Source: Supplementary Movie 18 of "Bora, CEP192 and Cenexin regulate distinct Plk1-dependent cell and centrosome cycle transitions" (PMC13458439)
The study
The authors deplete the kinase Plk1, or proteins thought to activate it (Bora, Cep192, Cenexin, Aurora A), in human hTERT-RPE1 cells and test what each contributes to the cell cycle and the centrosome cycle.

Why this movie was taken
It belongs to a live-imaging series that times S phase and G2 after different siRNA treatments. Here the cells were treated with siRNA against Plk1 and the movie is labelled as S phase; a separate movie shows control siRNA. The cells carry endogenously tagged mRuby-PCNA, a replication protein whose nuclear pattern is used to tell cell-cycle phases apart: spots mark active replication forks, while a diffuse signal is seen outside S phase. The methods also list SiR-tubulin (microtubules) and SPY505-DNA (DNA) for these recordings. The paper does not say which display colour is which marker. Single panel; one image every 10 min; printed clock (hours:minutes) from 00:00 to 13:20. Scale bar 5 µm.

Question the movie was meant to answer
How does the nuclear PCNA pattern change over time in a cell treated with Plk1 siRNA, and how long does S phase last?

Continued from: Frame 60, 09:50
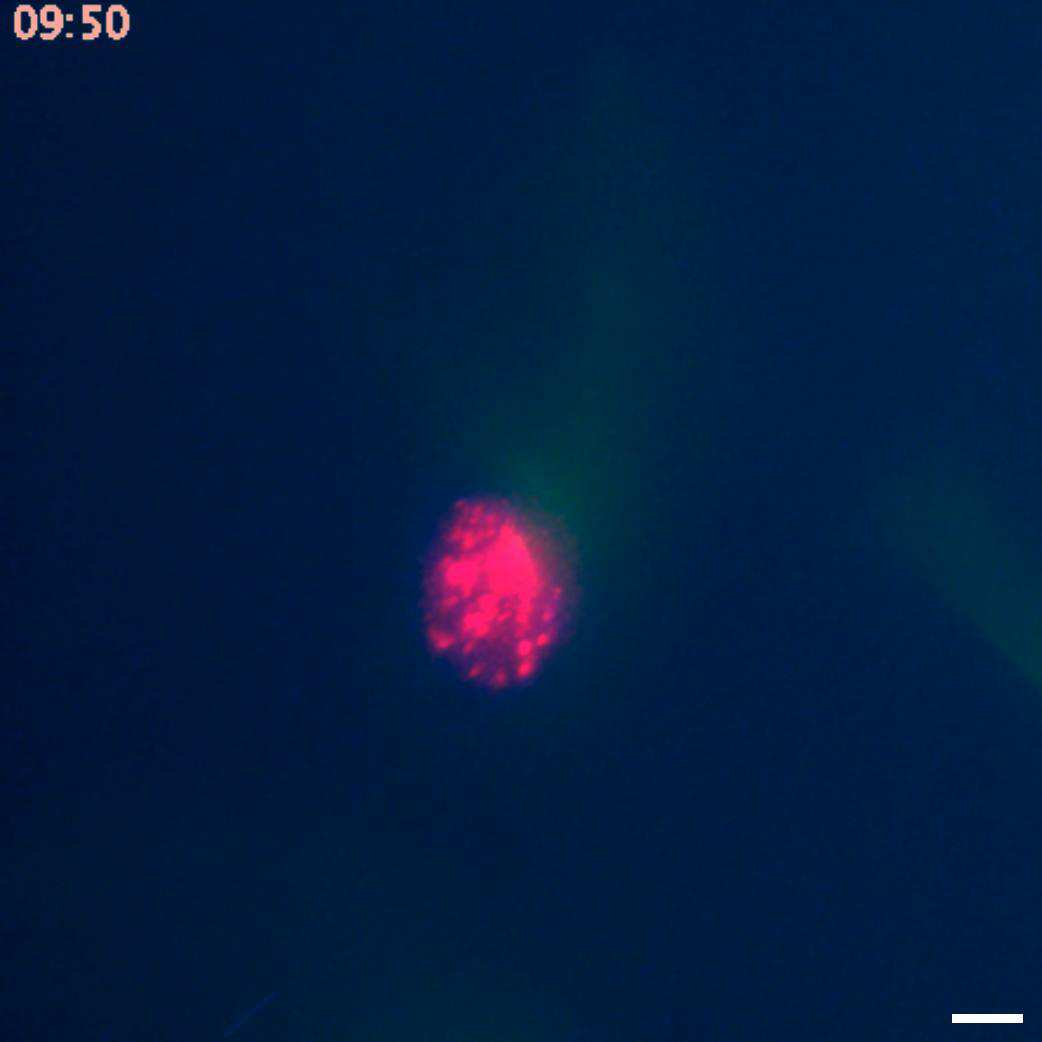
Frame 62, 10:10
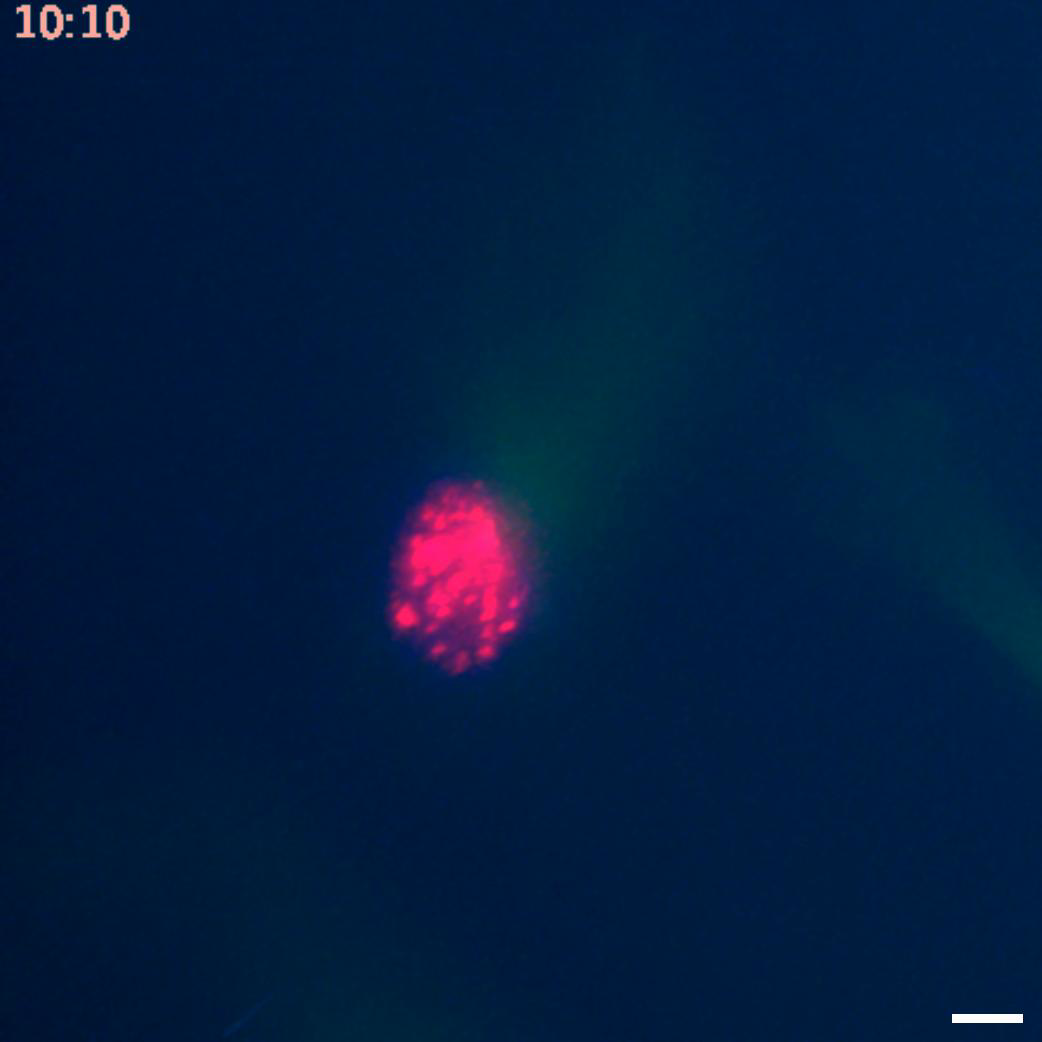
The cell continues into probable late S phase, with its remaining replication gathered in large blocks and separate foci. The compact mRuby-PCNA mass joins the cluster opposite into a broad, uneven band across the leading half of the nucleus. Such a band probably contains several late-firing domains lying together, so it weakens my guess of a single inactive X, though overlap in depth could also merge them. A focus on the flank farthest from the tubulin arm becomes compact and bright, about 1.5 µm across, and at the trailing end foci stand apart along the rim around dimmer chromatin. Dozens of sites remain, so S phase is not ending; clustered foci have lasted at least 5 h 30 min.

The nucleus, little changed in size, shifts about 3 µm, mostly sideways rather than along its long axis. The densest tubulin stays at its leading end and the arm tilts, so the cell is probably re-angling its polarity axis, with nucleus and presumed centrosome still coupled.

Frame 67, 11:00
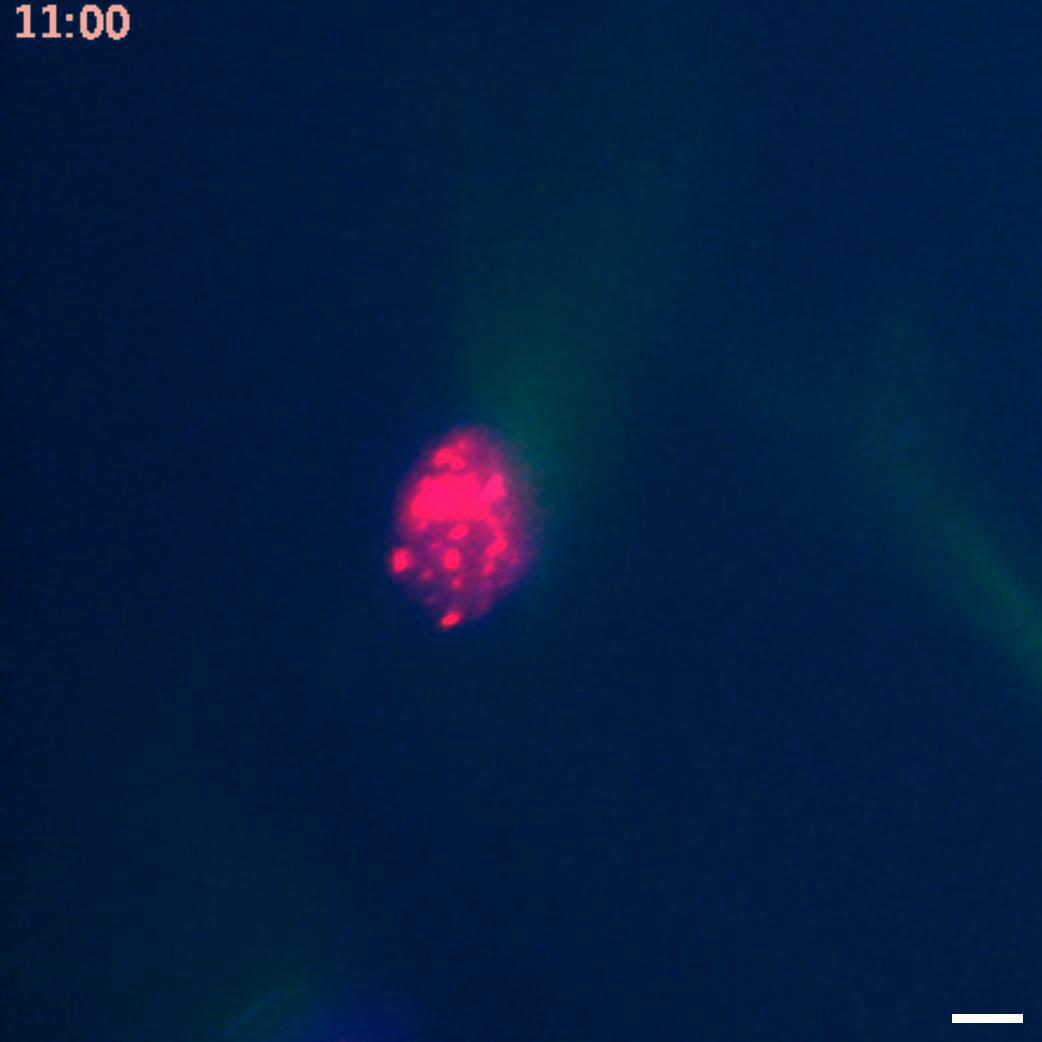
The cell is now convincingly in late S phase: replication is finishing across most of the nucleus and continues in a few large domains. Many small mRuby-PCNA foci fade, particularly along the trailing margins and in the interior, leaving roughly 15 to 20 distinct sites, most about 1 µm across. Between them lies a smoother, dimmer signal, as expected if clamps are unloaded from completed DNA and return to the nucleoplasm. The uneven band condenses into a mass about 6.5 by 3 µm, with an oblique seam visible at 10:50, so it probably holds adjoining late-replicating heterochromatin domains rather than one. The flank focus persists, and one at the trailing tip brightens from about 10:30, so some domains probably start or intensify as others finish. Clustered foci have lasted at least 6 h 20 min, and S phase has not ended.

The nucleus, about 14 by 10 µm, advances 3 to 4 µm in uneven steps toward the dense tubulin, so migration continues alongside replication.

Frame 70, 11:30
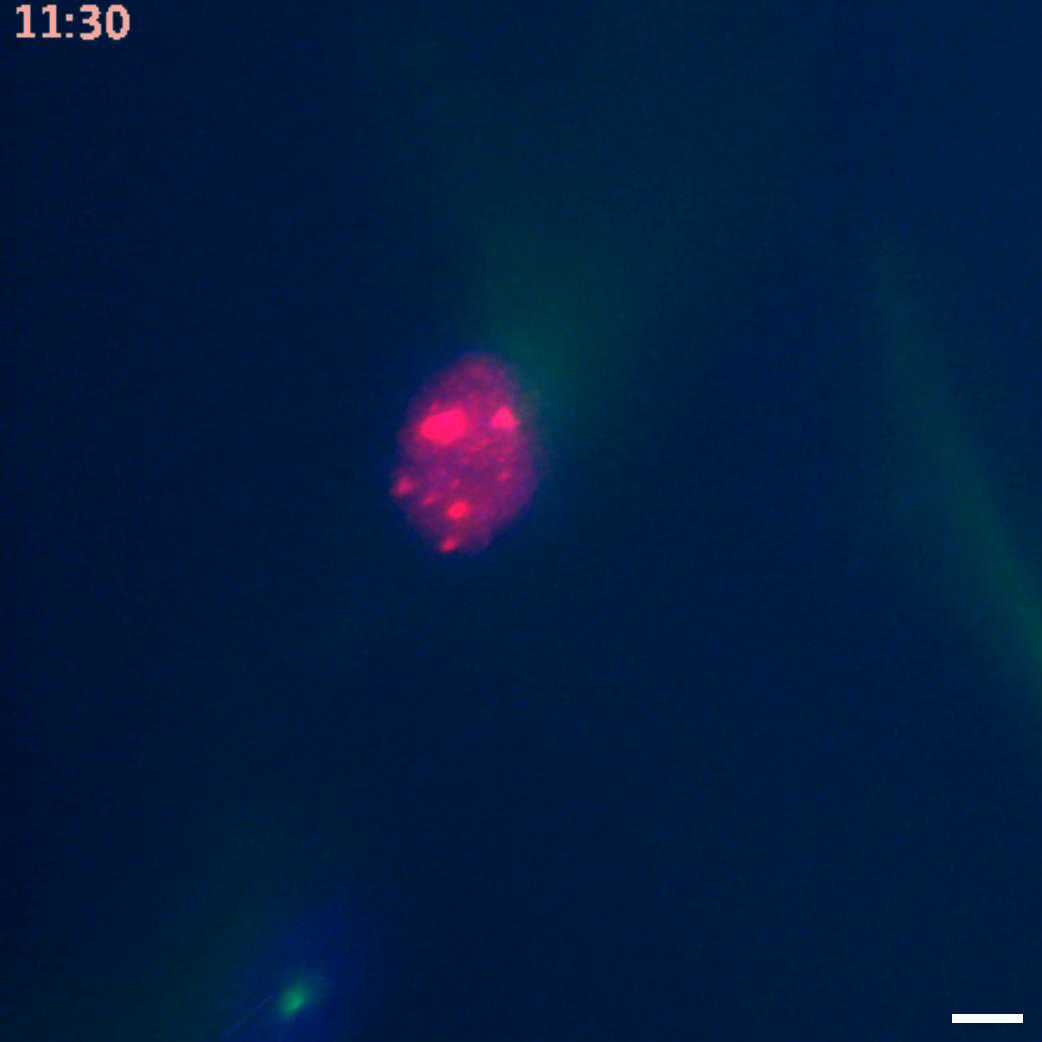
The cell is nearing the end of S phase: most remaining late-replicating domains finish within 30 min. By 11:10 the large mRuby-PCNA mass separates along its seam into a main block and a smaller neighbour. By 11:30 these are about 3 by 2.5 µm and under 2 µm across, supporting adjoining domains rather than one. Foci at the leading end fade by 11:20, and the flank and trailing-tip foci weaken by 11:30. An interior focus near the trailing end stays compact and bright. Only about 6 to 10 clear sites remain over a smooth nucleoplasmic signal, as expected when clamps are unloaded and few new forks start. Clustered foci have lasted at least 6 h 50 min, so Plk1 siRNA has not visibly blocked late replication.

The nucleus keeps its size and advances about 5 µm toward the dense tubulin, mostly after 11:10. A small, bright tubulin-like spot beside a diffuse, possibly DNA signal enters the field behind it at 11:10; this may be a neighbouring cell, but debris is possible.

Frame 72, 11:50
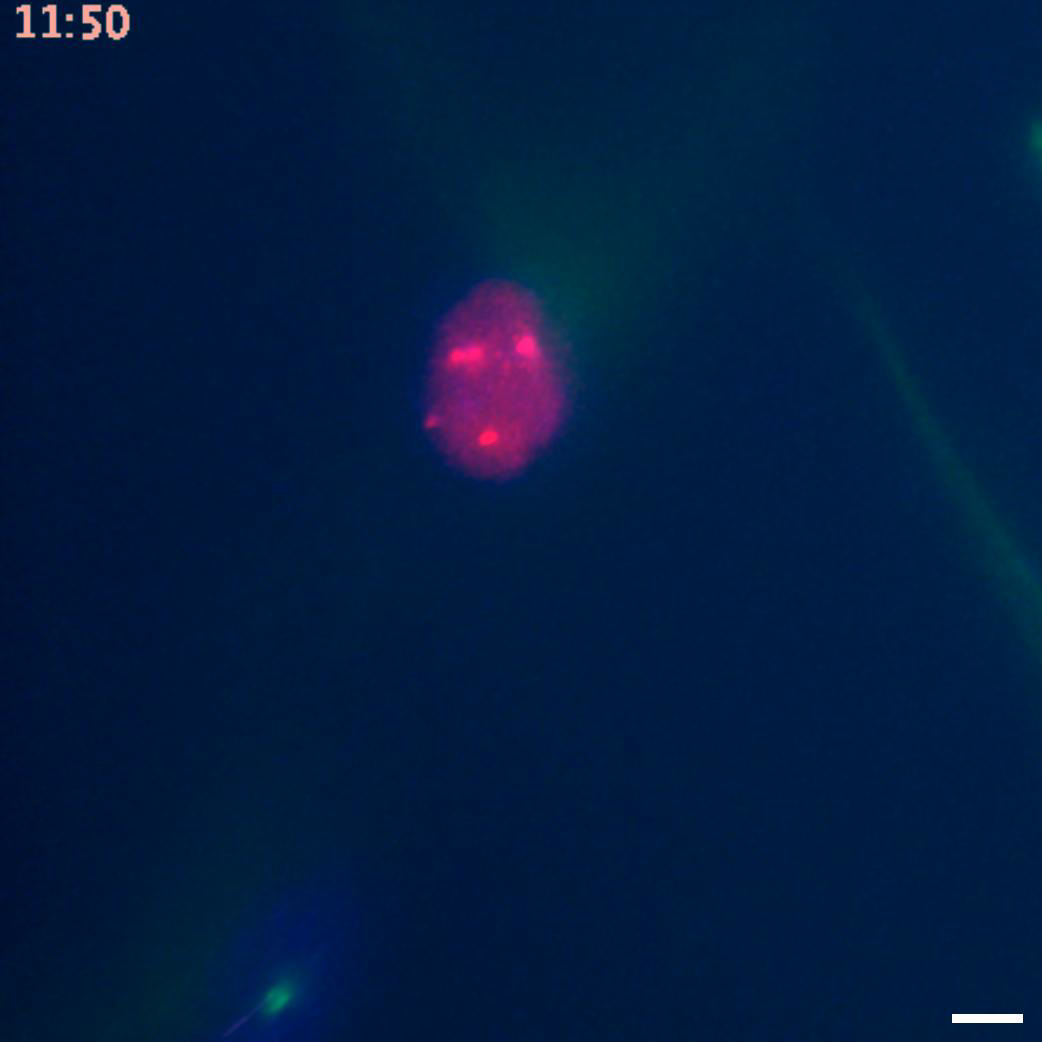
The cell is finishing S phase, with only four clear replication sites left over a nearly even nucleoplasmic mRuby-PCNA signal. The trailing-tip focus and most small interior foci are gone by 11:40. By 11:50 the main block has shrunk to a two-lobed strip about 2.5 by 1 µm, while its neighbour, the compact interior focus and a faint flank focus persist in place. Forks are probably meeting within each block, and clamps are being unloaded as the last DNA is completed. The two lobes suggest that the block held more than one domain, or that one domain is finishing from its middle outward. S phase has not strictly ended: clustered foci have lasted at least 7 h 10 min, and G2 would need these sites to disappear too.

The nucleus, still about 14 by 10 µm, advances 5 to 6 µm, slightly faster after 11:40. Faint tubulin ahead now diverges into two arms, so the leading protrusion is probably forking. The tubulin-like spot behind stays nearly in place, making drifting debris less likely.

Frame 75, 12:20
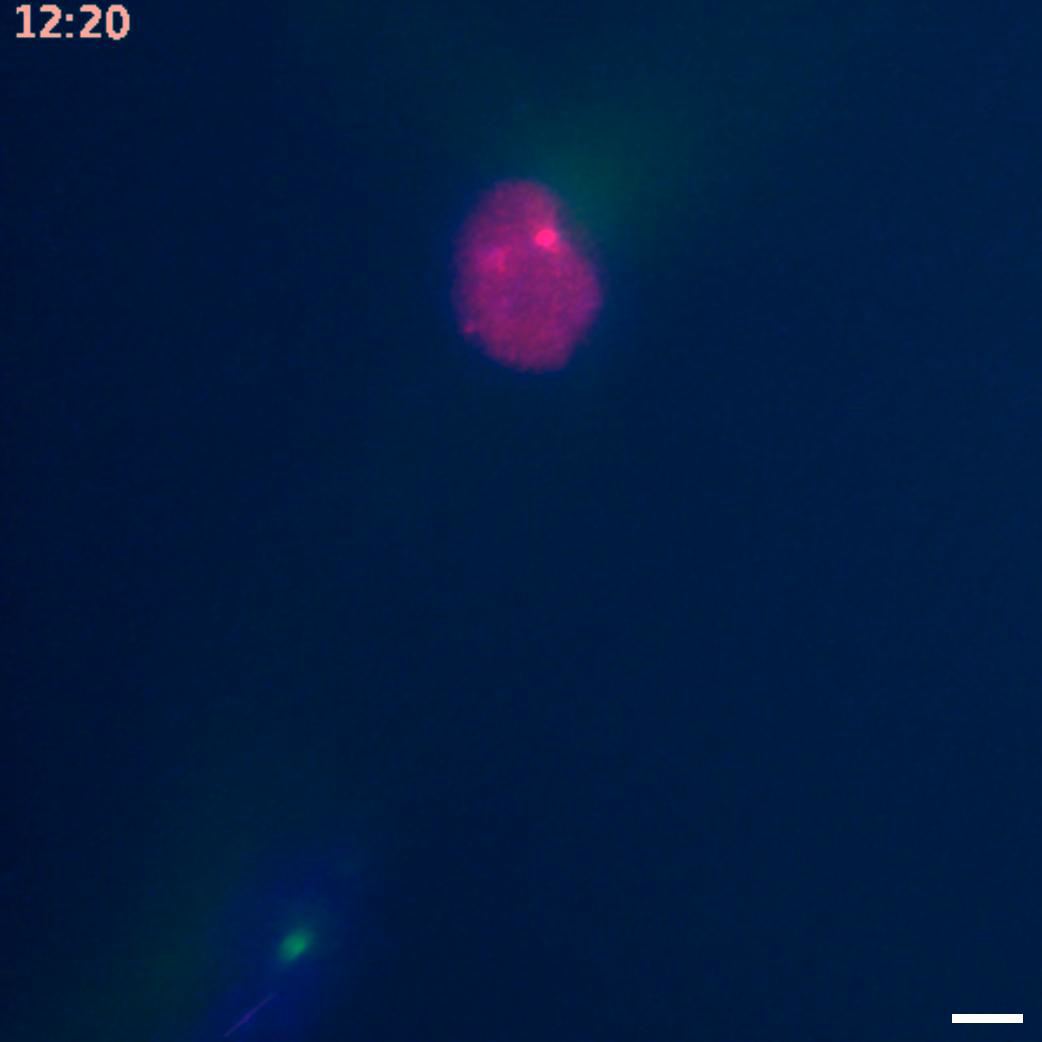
The cell is at the very end of S phase: one strong replication site remains, and mRuby-PCNA is nearly even elsewhere in the nucleus. All four sites persist at 12:00. The compact trailing-end focus is then lost by 12:10, and the two-lobed strip fades to a faint patch by 12:20, when the flank focus is barely visible. Domains are therefore finishing one by one, probably as converging forks let clamps unload. The surviving focus and the fading strip both lie on or beside the two DNA-bright spots that have marked this half of the nucleus since the start, which supports condensed heterochromatin among the last DNA to replicate. Clustered foci have lasted at least 7 h 40 min; G2 has not strictly begun.

The nucleus advances 7 to 8 µm, fastest between 12:00 and 12:10, behind the dense tubulin. A shallow indentation forms beside the surviving focus by 12:20, perhaps from microtubule or motor forces.

The tubulin-like spot behind moves about 4 µm with its diffuse halo, so a migrating neighbouring cell is now likelier, while the other neighbour's tubulin-rich process leaves view.

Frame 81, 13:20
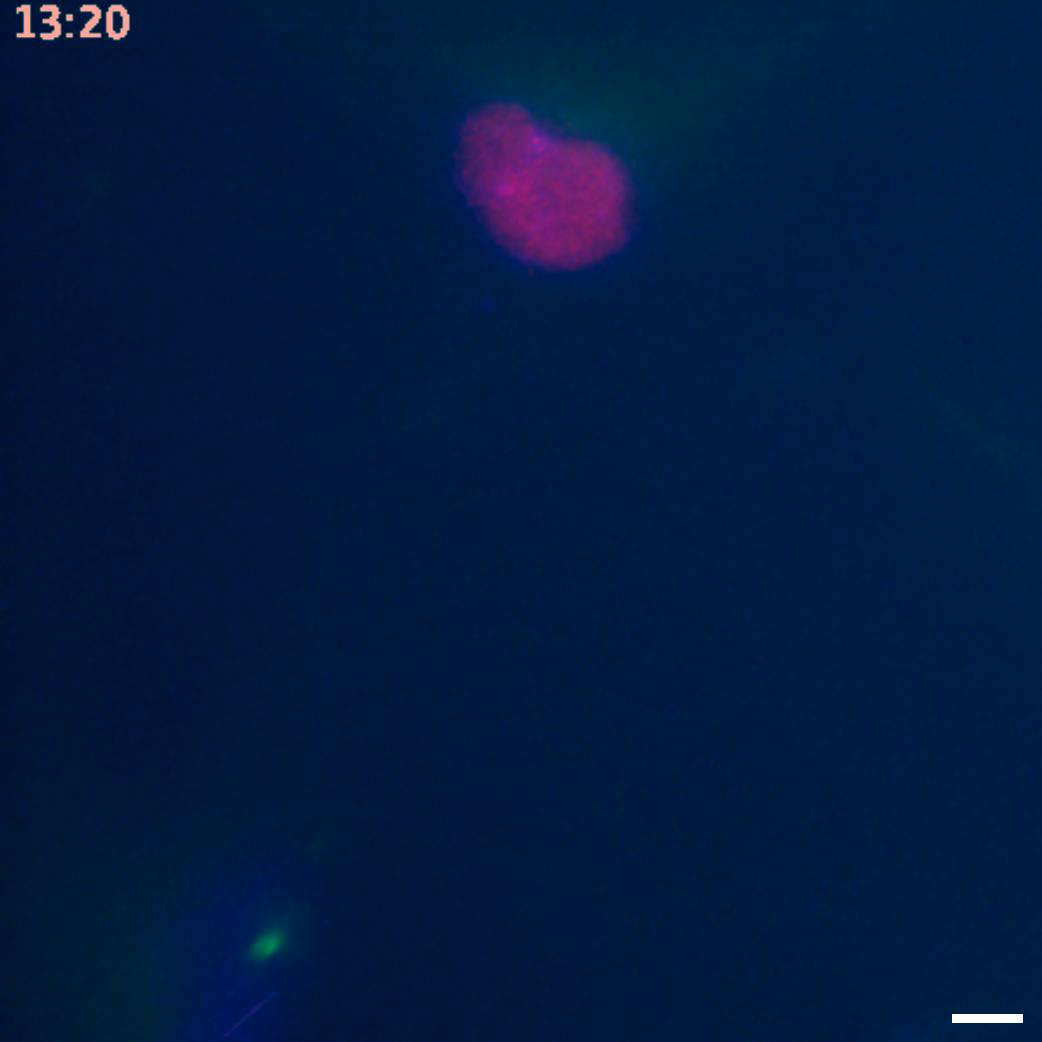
The cell completes visible S phase and probably enters G2, as its last strong replication site finishes. That mRuby-PCNA focus begins to shrink by 12:30, is about 1 µm across at 12:50 and a trace of about half a micrometre at 13:00 to 13:10, so the final clamps are probably being unloaded. By 13:20 PCNA is nearly even across the nucleus. The spots still seen at the notch and the former strip are mainly the two DNA-bright spots present from the beginning, with only a faint PCNA excess. Persistent heterochromatin that replicates last would explain this, though a nuclear fold could contribute. Clustered foci lasted about 8.5 h from 04:40, and about 9 h from the first patches. If the PCNA rise between about 01:10 and 02:40 marked S-phase entry, S phase took about 10.5 to 12 h. Plk1 siRNA therefore did not prevent completion here, but this cell alone cannot show a delay.

The nucleus advances about 6 µm, slowing after 13:00, and turns as its notch deepens into a two-lobed outline facing the dense tubulin. Forces from the probable centrosome and microtubules may be pressing there. No mitotic entry is seen.

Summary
PCNA clamps DNA polymerases to the template, so mRuby-PCNA foci show where replication is active and their loss shows where it has finished. This RPE1 cell, treated with Plk1 siRNA, began with a small nucleus and grainy, unresolved PCNA, so late G1 and early S were equally possible. Nuclear PCNA roughly doubled between about 01:00 and 02:40 while its pattern became smoother, probably around S-phase entry. Patches appeared from about 03:30 and persisted, then coarsened and spread toward the nuclear margin by 06:20, fitting mid S. From about 09:50 replication concentrated in large blocks, probably late-replicating heterochromatin. By 11:00 some 15 to 20 sites remained, by 11:50 four, and by 12:20 one strong focus, which was a trace at 13:00 to 13:10. PCNA was nearly even at 13:20, as expected in G2, and no mitosis was seen.

The nucleus enlarged from about 10 by 7 to nearly 14 by 10 µm by 06:20, then changed little in size. It kept migrating beside the densest tubulin signal, probably near the centrosome. The cell reversed polarity between about 07:40 and 09:50, so movement and replication continued together.

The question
The movie answers this partly. The PCNA sequence is unresolved grain (00:00), a brighter and smoother nucleus (02:40), first patches (03:30 to 04:40), many clusters (07:20), large blocks with separate foci (10:10), a few sites (11:50), one strong focus (12:20) and a nearly even signal (13:20). Clustered foci lasted about 8.5 h from 04:40, or about 9 h from the first patches. In this type of reporter cell, rising PCNA marks S-phase entry [PMC5464964]; counted from the rise here, S phase took about 10.5 to 12 h. Early S at 00:00 cannot be excluded, so this is an estimate. In the paper's control siRNA S-phase movie, one cell already shows PCNA patches at its start and none after 4 h 30 min, so its whole S phase is not seen. The end can be compared more fairly: a population of some 20 sites clears in about 40 min in that cell and about 1 h in a second control cell, but takes more than 2 h here. That suggests slower completion after Plk1 siRNA, but a few cells, without a measure of depletion, cannot establish it.

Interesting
First, two spots in the probable DNA channel mark the same half of the nucleus near the notch from 00:00 to 13:20. PCNA is little enriched there until about 03:20, becomes concentrated by 04:00, and the last strip and focus finish on or beside these spots. They are probably condensed heterochromatin, perhaps including the inactive X, which in other cells replicates in late S [PMC10442229], but early enrichment at late-finishing sites is puzzling. A fold does not easily explain PCNA changing while the DNA signal does not. Confidence is moderate for persistent dense chromatin and low for its identity; H3K27me3 or H3K9me3 staining, XIST FISH and z-stacks would test it.

Second, the nuclear outline roughly doubled in area by about 06:20 and then stopped growing while replication continued for over 6 h. Part of that growth preceded any resolved foci. Nuclear size may follow import or cell spreading rather than DNA content. I am confident of the outline, not of volume; 3D imaging with integrated DNA signal would test this.

Third, the notch repeatedly faced the dense tubulin and deepened into a two-lobed outline as S phase ended. Microtubules and dynein may press on the envelope, either through migration or G2 preparation. Confidence is moderate for the association and low for the cause; a centrosome marker, dynein or LINC disruption, and control cells would test it.

